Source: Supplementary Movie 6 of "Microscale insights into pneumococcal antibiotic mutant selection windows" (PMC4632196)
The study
The authors expose the human pathogen Streptococcus pneumoniae (pneumococcus) to a range of antibiotics at inhibitory concentrations and follow growth, gene expression activity, survival and single-cell behaviour.

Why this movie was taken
To follow single cells of the capsule mutant D39 Δcps during treatment with cephalexin (LEX), a cephalosporin that inhibits cell wall synthesis by targeting penicillin-binding proteins; it is part of testing whether cell size plays a role in susceptibility to this drug. Cells sit on a semi-solid polyacrylamide slide prepared with growth medium and containing 1.0 µg/ml cephalexin, at 37 °C. Single panel, phase contrast only, no fluorescent marker; cells appear dark on a grey background. One image every 10 min for about 20 h. The printed clock (h:min) starts at 01:00 because the first hour after the start of cultivation was needed to stabilise the slide. Scale bar 5 µm. There is no untreated or wild-type panel in this movie.

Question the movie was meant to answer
How do individual capsule-mutant cells and their progeny respond to cephalexin over time, and how similar are their responses to one another?

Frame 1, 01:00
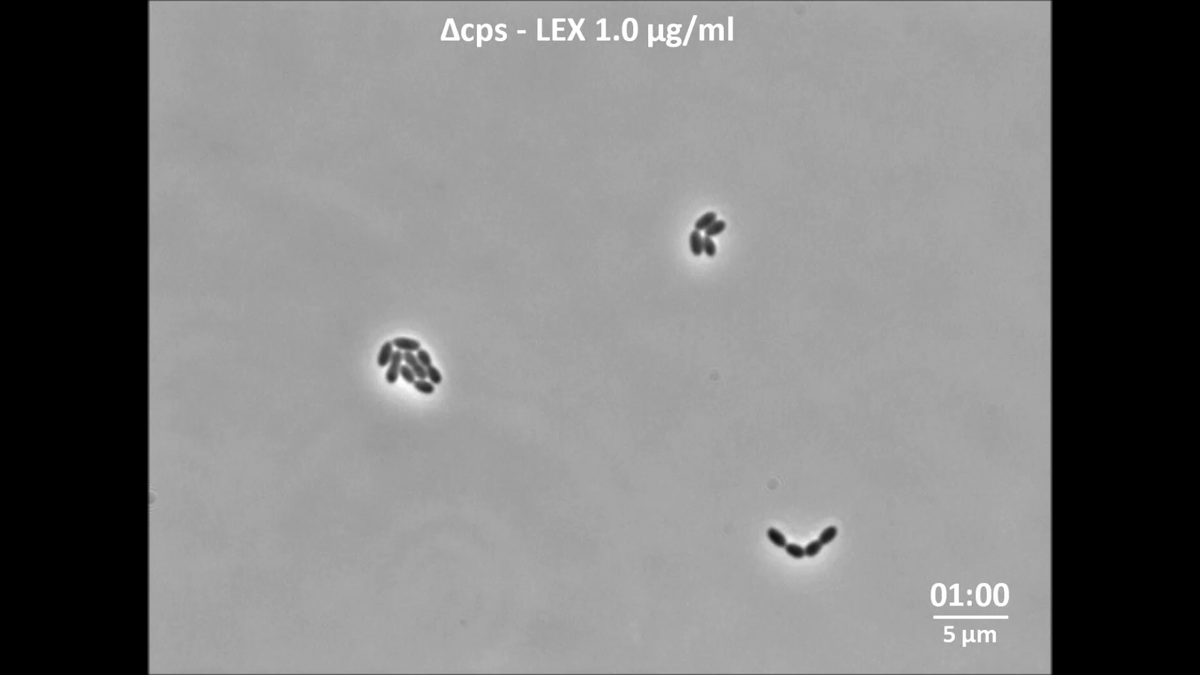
Three small families of unencapsulated *Streptococcus pneumoniae* have been on drug-containing medium for about an hour, and their cells still look intact. Pneumococcus is an ovococcus. Each cell builds new wall in a midcell zone, where penicillin-binding proteins (PBPs) crosslink peptidoglycan both to elongate the cell and to close the septum. In other work, PBP2x has been tied mainly to septal synthesis and PBP2b to peripheral elongation. Daughters then separate when hydrolases cut the shared wall, and incomplete cutting leaves pairs or chains.

Cephalexin acylates PBPs, so cells that keep growing may do so with faulty division and wall repair. Beta-lactam-treated pneumococci often eventually lyse, helped by the autolysin LytA. The movie asks whether these cells elongate, swell, divide or lyse, and whether relatives do so in step.

For now, the cells are uniformly phase-dark, as expected for dense cytoplasm behind an unbroken envelope, and mostly short ovoids about 1–2 µm long. One family forms a cluster of about nine cells, one a group of four, and one a four-cell chain still joined pole to pole. Several cells in the cluster are longer, and some are waisted at midcell, suggesting division in progress. One frame cannot tell ordinary pre-division length from early drug-induced elongation.

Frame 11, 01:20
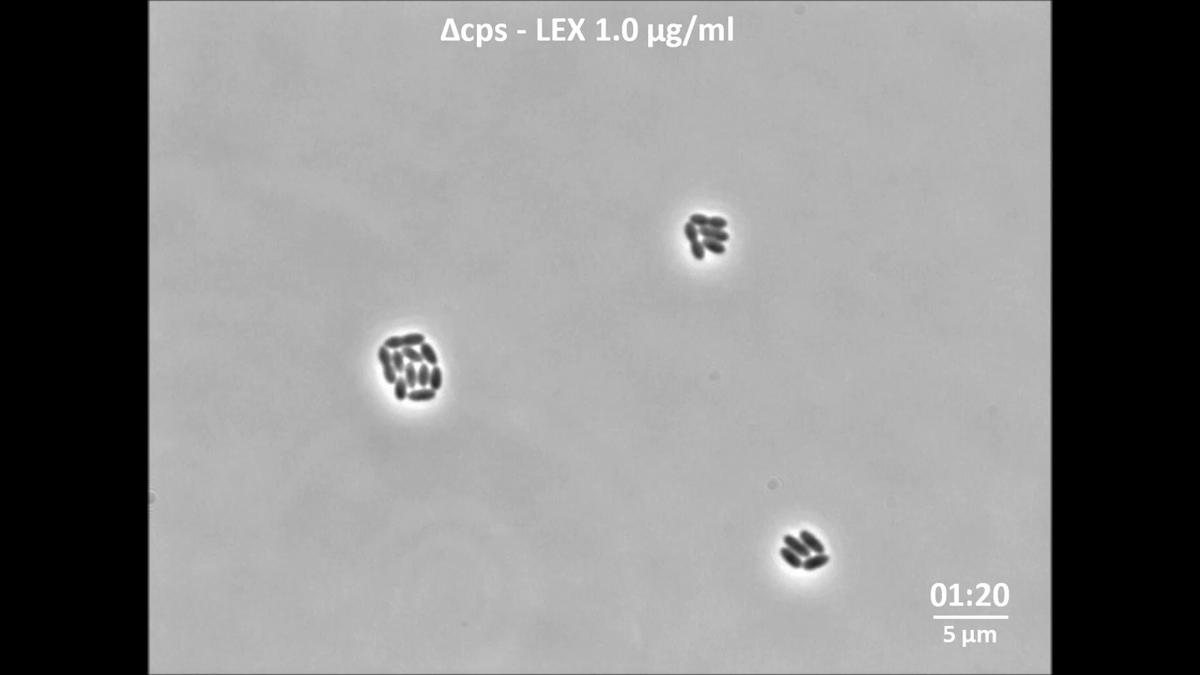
All three families are still growing an hour and twenty minutes in, so cephalexin has not yet stopped wall synthesis or visibly broken the envelope. The cluster of about nine has reached roughly a dozen cells, and the upper group of four now shows about six or seven cell bodies, some probably joined pairs whose septa are not finished. Enough PBP activity therefore seems to remain for constriction, though some of these divisions may have begun earlier.

The four-cell chain has not added a clear new cell. Its members lengthened from about 1.4 to 2 µm and folded into a side-by-side packet, mostly within the first ten minutes. The links between poles probably acted as hinges or were partly cut by hydrolases, while surface attraction or capillary forces drew the cells together. This elongation could be normal growth before division or an early septation delay. Every cell remains phase-dark, with no lysis.

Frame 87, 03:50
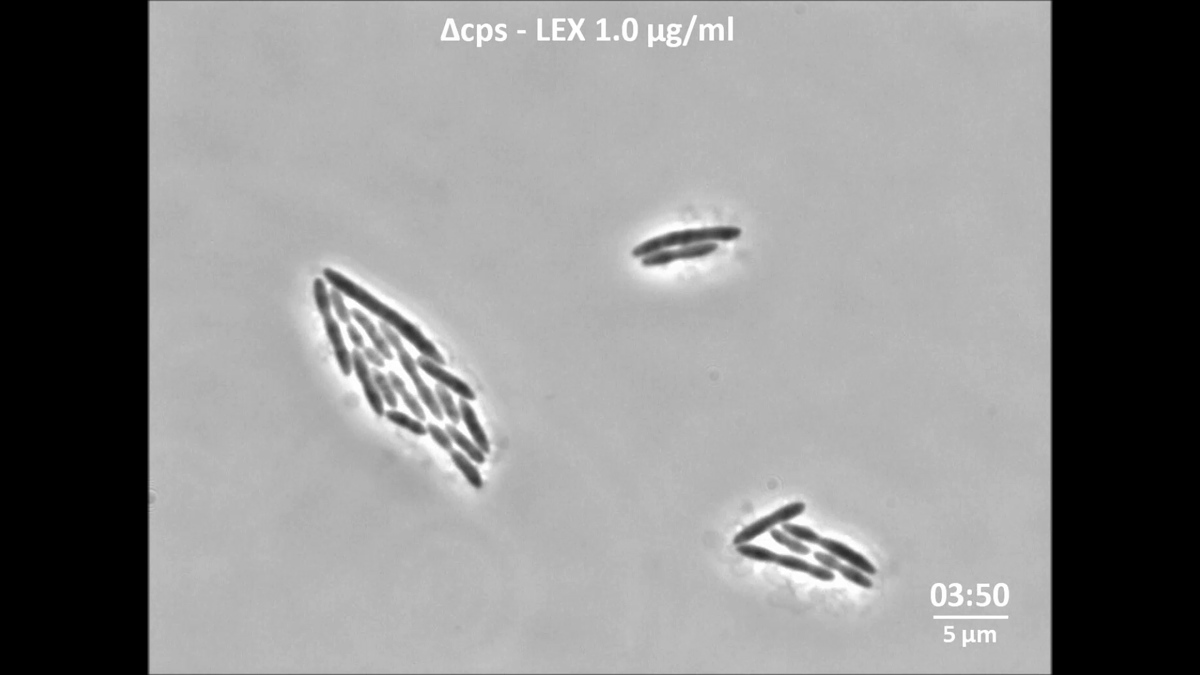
The cells keep growing but increasingly fail to divide, and some of them now lyse. Short ovoids have become rods, many 3–5 µm long, and the longest single or still-joined bodies reach about 7–10 µm. Their width changes little, so peripheral wall synthesis evidently continues while septation lags. This fits cephalexin blocking septal PBP2x more than PBP2b, though the movie cannot identify the target. Division is not abolished: the former four-cell packet reaches about ten bodies by 03:00. The elongation noted earlier now looks like the start of this septation delay.

Lysis comes abruptly. The upper family drops from several cells to two or three between 03:00 and 03:20, and the lower family thins out by 03:50, both leaving faint debris. LytA probably helps. Survivors beside the debris stay dark and lengthen, so relatives do not die in step. The large cluster mostly persists; its paler inner cells may be losing cytoplasm, although neighbours' phase halos also lighten them.

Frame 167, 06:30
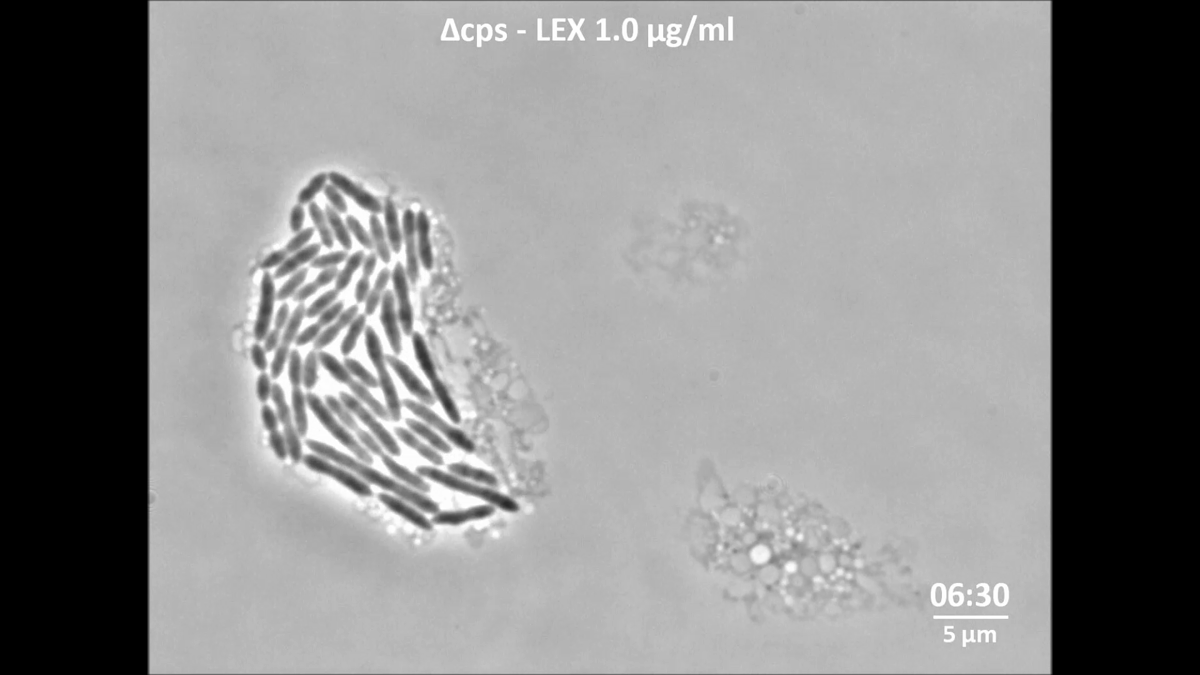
The three families have parted ways: two are extinct, while the large cluster divides faster than it dies. The upper pair lyses between 03:50 and 04:00. The lower family still adds cell bodies until 04:20, falls to one rod by 05:10 and is gone by 05:40. It leaves collapsed envelopes and rounded vesicles, probably membrane and wall remnants.

The cluster loses cells too, and debris collects mainly along one flank. Its numbers stall near 20 until 04:40, then climb to roughly 60–70, a net doubling of a little over an hour. Many cells are now 2–4 µm long and waisted, so septation has partly recovered; lysis of long cells may also shorten the population.

Active drug around the cluster may have fallen through cephalexin decay or binding to PBPs in cells and debris. Adaptation, or simply more starting cells, could also explain survival; a resistance mutation is not shown. The paler inner cells kept dividing, so their paleness was mostly a phase effect, not cytoplasm loss.

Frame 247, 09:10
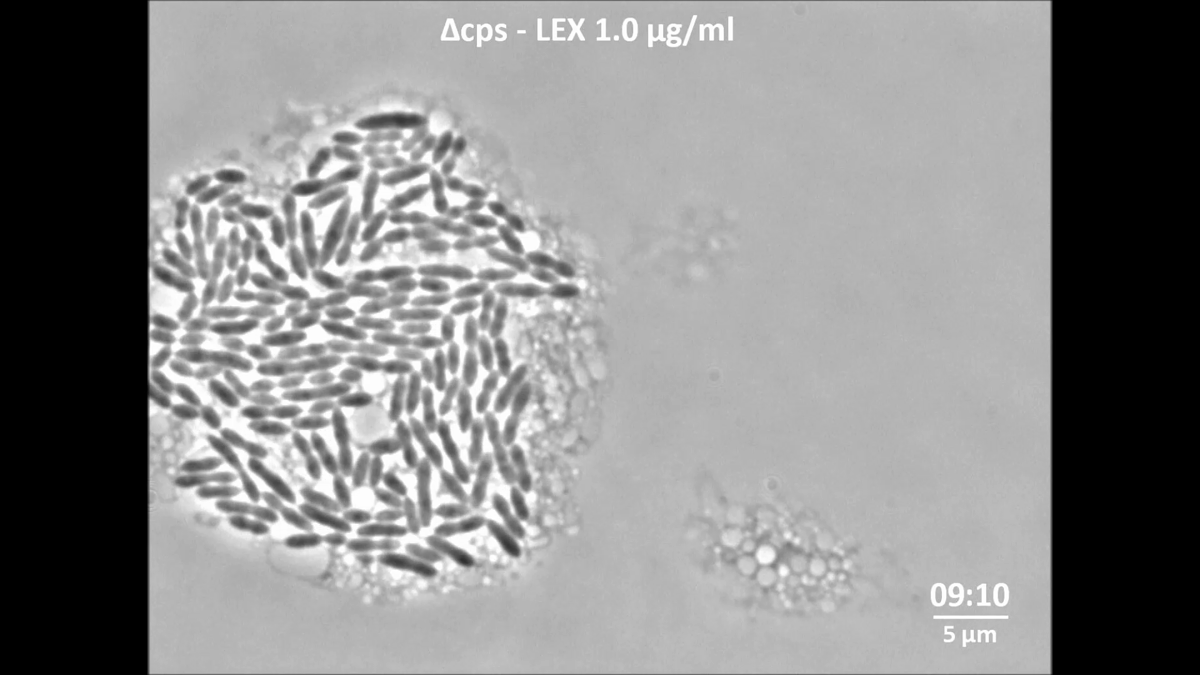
The surviving cluster keeps outgrowing its losses, and septation recovers further. A patch of cells along the debris-laden flank lyses between 06:40 and 07:00, briefly holding back the total mass of living cells. The population then climbs to roughly 200 visible cells by 09:10, an underestimate because the colony now reaches the edge of view. Many cells are now 2–3 µm long, waisted or joined in short chains, and the longest rods have become scarce through division, lysis or both. PBP activity therefore seems increasingly sufficient to close septa, which fits falling active drug or adaptation without distinguishing them.

Death continues unevenly. A pale, rounded body about 2–3 µm wide appears inside the colony by 08:00 and persists, probably a swollen envelope whose wall failed. At the lower margin, a smooth, thin-edged bulge appears at 08:50 and spreads to about 4 µm across by 09:10, probably a membrane ballooning out where no neighbours confine it. Neighbours keep dividing around both, so even close relatives differ in fate. Neither extinct family regrows; one remnant fades while the other keeps rounded vesicles.

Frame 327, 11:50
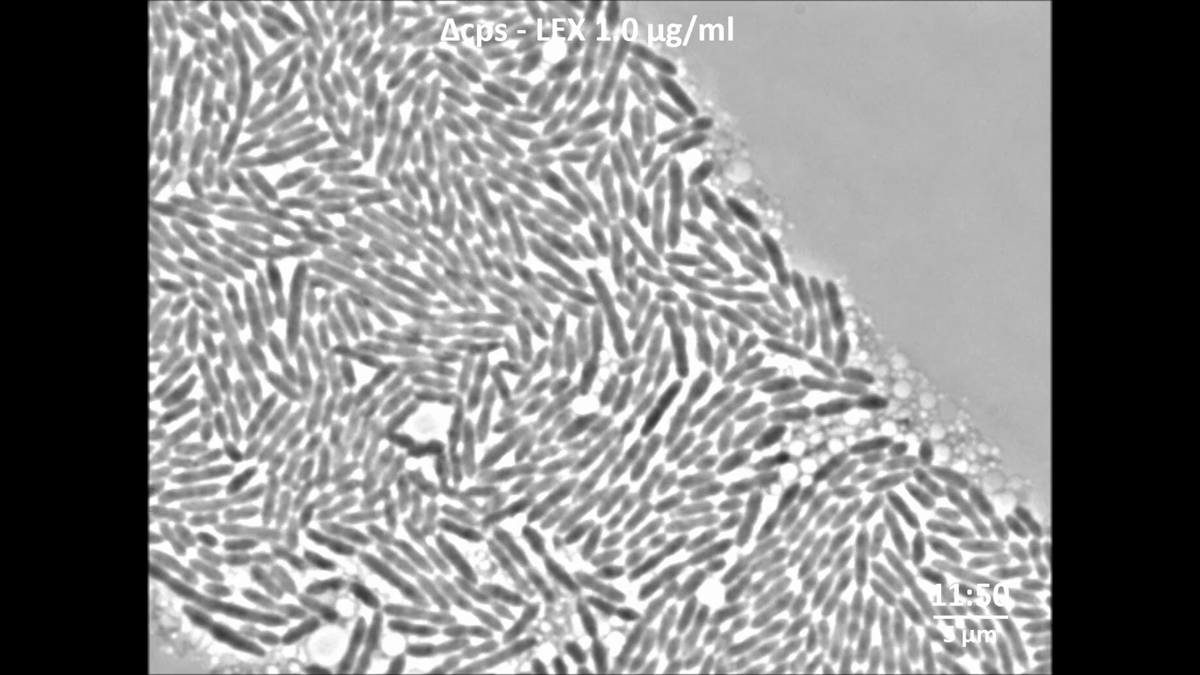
Growth now far outpaces death: the visible population rises from about 200 to several hundred, probably 800 or more, cells by 11:50. A second colony that entered from outside the view at 09:50 contributes to this and meets the first by 11:00. Its survival means recovery was not unique to one cluster, which makes a single rare mutation less likely and fits a general fall in active cephalexin, tolerance, or a dose that some families can outlast.

Most interior cells are now about 2–3 µm long and waisted, so their septa are closing. Rods of about 4–6 µm persist, especially near the margins, so division remains uneven. Local lysis leaves pale patches near the lower edge by 10:10 and again around 11:10, but neighbours press in and largely fill them. The ballooned body at that edge rounds up to about 3 µm.

Growth pressure also sweeps up the dead: the advancing front overruns the upper remnant, and the lower family's vesicles are squeezed into the seam between colonies. Living cells bend around the persistent swollen body, which shows no regrowth.

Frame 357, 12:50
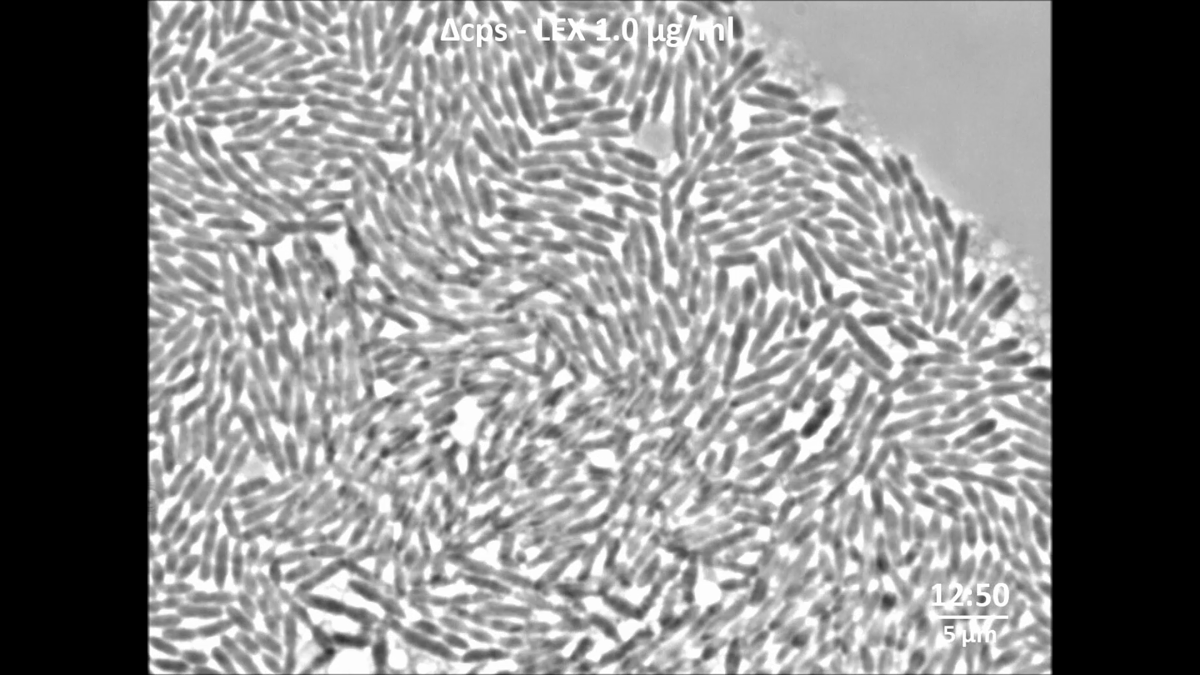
The merged population has become crowded enough to start growing out of its single layer. From about 12:20, cells near the old swollen body lose their crisp outlines in a patch that spreads by 12:50, with another toward the lower right. Cells at the front stay sharp, so this is local: growing cells are probably being squeezed over or under one another where neighbours block sideways expansion. Cell counts from here on underestimate growth.

The front still advances roughly 9–10 µm in the hour, fills most of the notch between colonies and compresses the trapped vesicles. Interior cells remain mostly 2–3 µm and many are waisted, so septation persists, though some longer rods remain.

Lysis continues at isolated sites. An evenly grey, rounded body about 2–3 µm wide replaces rods near the upper margin by 12:40 and persists, probably a swollen envelope that lost cytoplasm. A paler, elongated body appears in the left interior at 12:40 but leaves only an open gap by 12:50, so one failed envelope lasts while another empties within minutes. Neighbours of both stay dense, so susceptibility still varies among close cells. The older swollen body's pale area shrinks as neighbours press inward.

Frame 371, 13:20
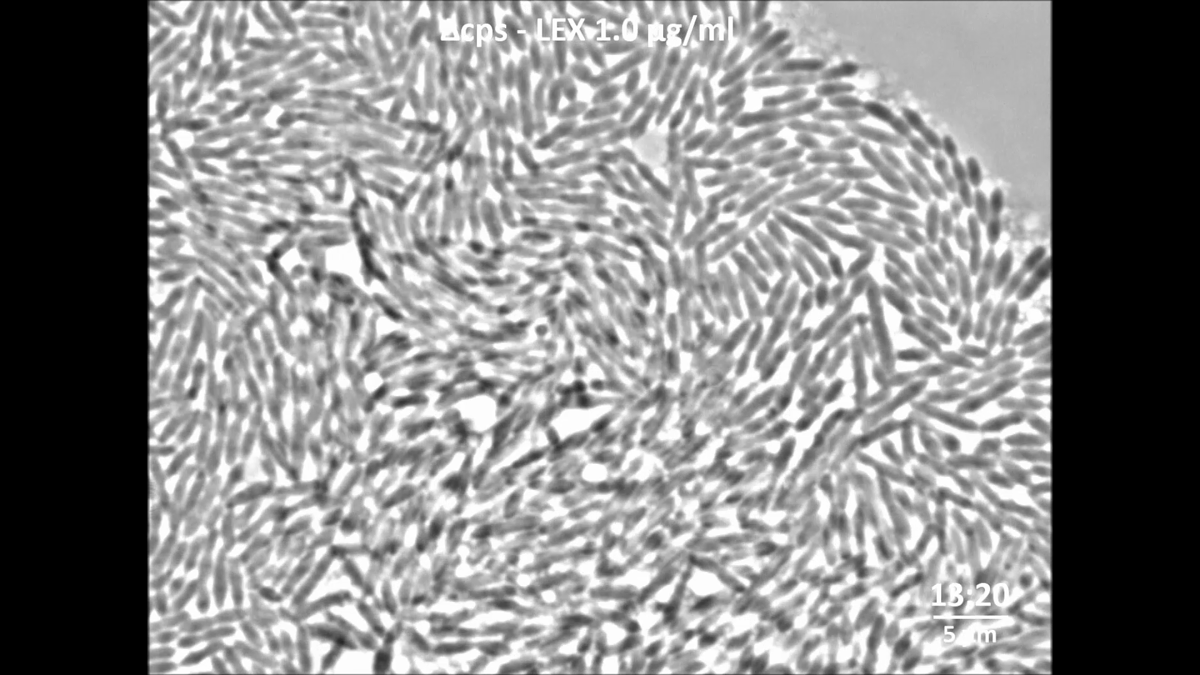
The colony is increasingly relieving its crowding by growing into the third dimension. The two patches of overlapping cells have joined into a broad zone through the centre and lower part of the population, where outlines cross and dense spots appear. By 13:20 a few small, round, dark profiles lie beside a central gap; these are probably cells tipped on end, although short fragments could look similar. Growing cells enclosed by neighbours probably buckle upward as pressure builds.

A spindle-shaped gap opens in this zone by 13:00 and persists, while a gap nearer the front, around a dark pair, is largely filled by 13:20. With no ghost visible in the new opening, lifting or realignment seems more likely than lysis, but a missed lysis is possible.

The front remains mostly a single layer and advances 3–4 µm in half an hour, somewhat slower than the 9–10 µm of the hour before, perhaps because more growth now goes upward. Waisted cells there show that division continues. The swollen body near the upper margin stays inert among dense neighbours, and no new lysis is clear, though overlap could hide it.

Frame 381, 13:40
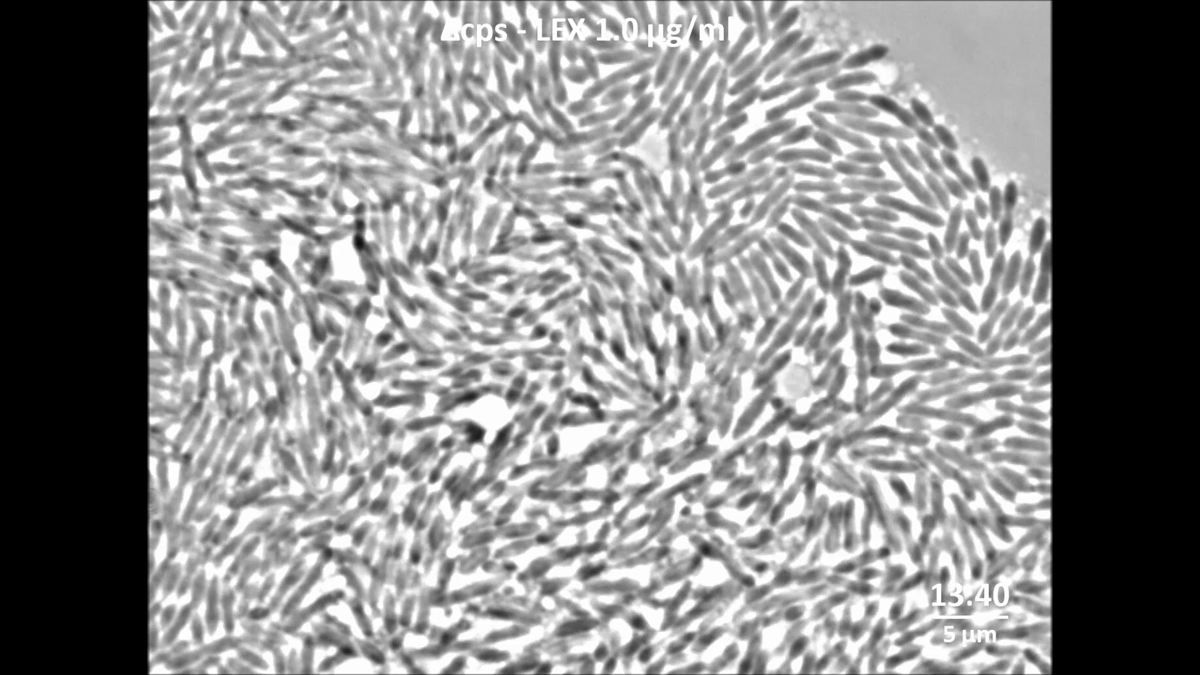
Cephalexin, or the wall damage it leaves behind, is still killing occasional cells inside a population that otherwise keeps growing. A rounded, low-density body about 2 µm wide appears by 13:30 among the dense rods between the overlap zone and the front, and it persists at 13:40. One cell there probably swelled and lost cytoplasm when its wall failed, within a single ten-minute interval, while its neighbours stayed dense and intact. The older body near the upper margin remains inert.

Crowding still drives cells out of the single layer: crossing outlines and dark overlaps now extend through the upper left and left interior. The round profiles beside the central gap give way to short, curved dark bodies by 13:40. This favours tipped cells settling back down over fragments, though a short chain rotating would look similar. The spindle-shaped gap persists.

At the front, ordered, partly waisted rods advance only about 1 µm in the twenty minutes, so outward expansion is slowing further. Cells that climb over one another would hide some growth, and depletion of nutrients or acid build-up could also contribute.

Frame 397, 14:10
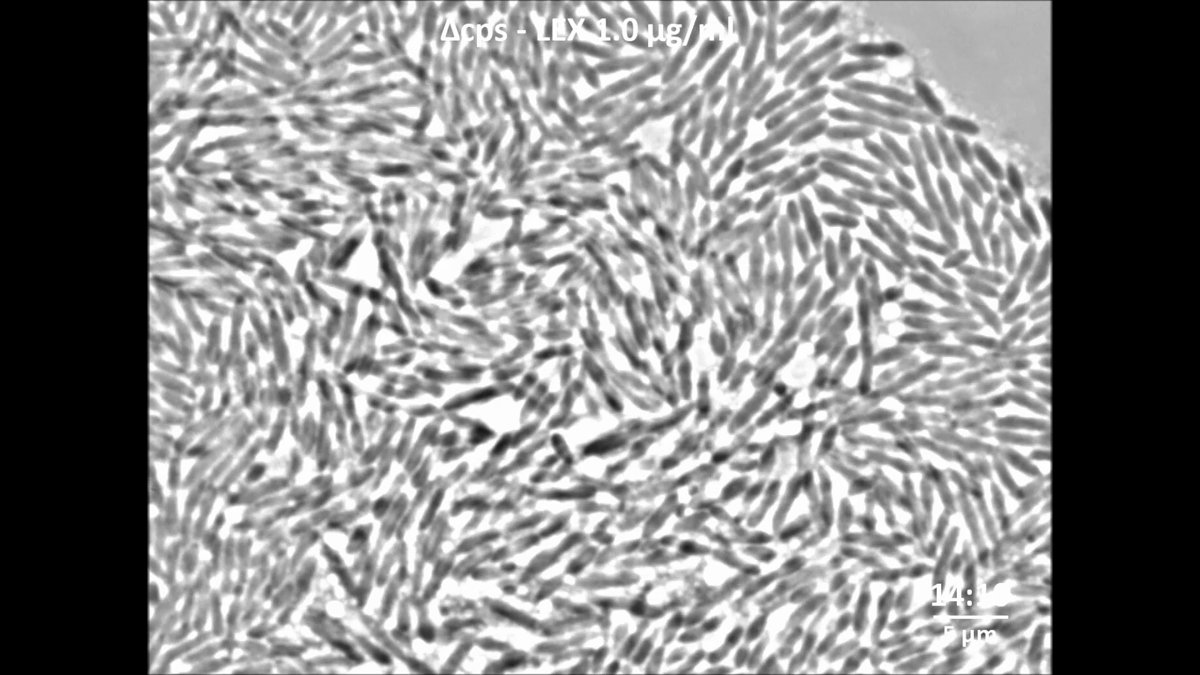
Scattered wall failure continues, and it now opens space inside the crowded colony. By 13:50 a pale, narrow, ghost-like area lies beside the swollen body reported at 13:40. Between 13:50 and 14:00 a second opening several micrometres long forms in the upper part of the overlap zone, where parallel dense rods had lain. An even, pale grey body lies in it at 14:00, so one or a few cells probably lysed within that ten minutes, although lifting or realignment could have widened the gap. Adjacent rods stay dense, so even tightly packed neighbours still differ in fate.

The body first seen at 13:30 pales from grey to a thin-edged ghost between 13:40 and 14:10 while staying roughly round, as expected if it leaks its remaining contents but keeps its membrane outline. The older gap to the left narrows to a triangle as living cells press in. The spindle-shaped gap persists.

Overlap spreads toward the front, so pressure is still driving cells out of the single layer. The front advances only about 1.5 µm in half an hour, continuing to slow, although its ordered, partly waisted rods suggest that division has not stopped.

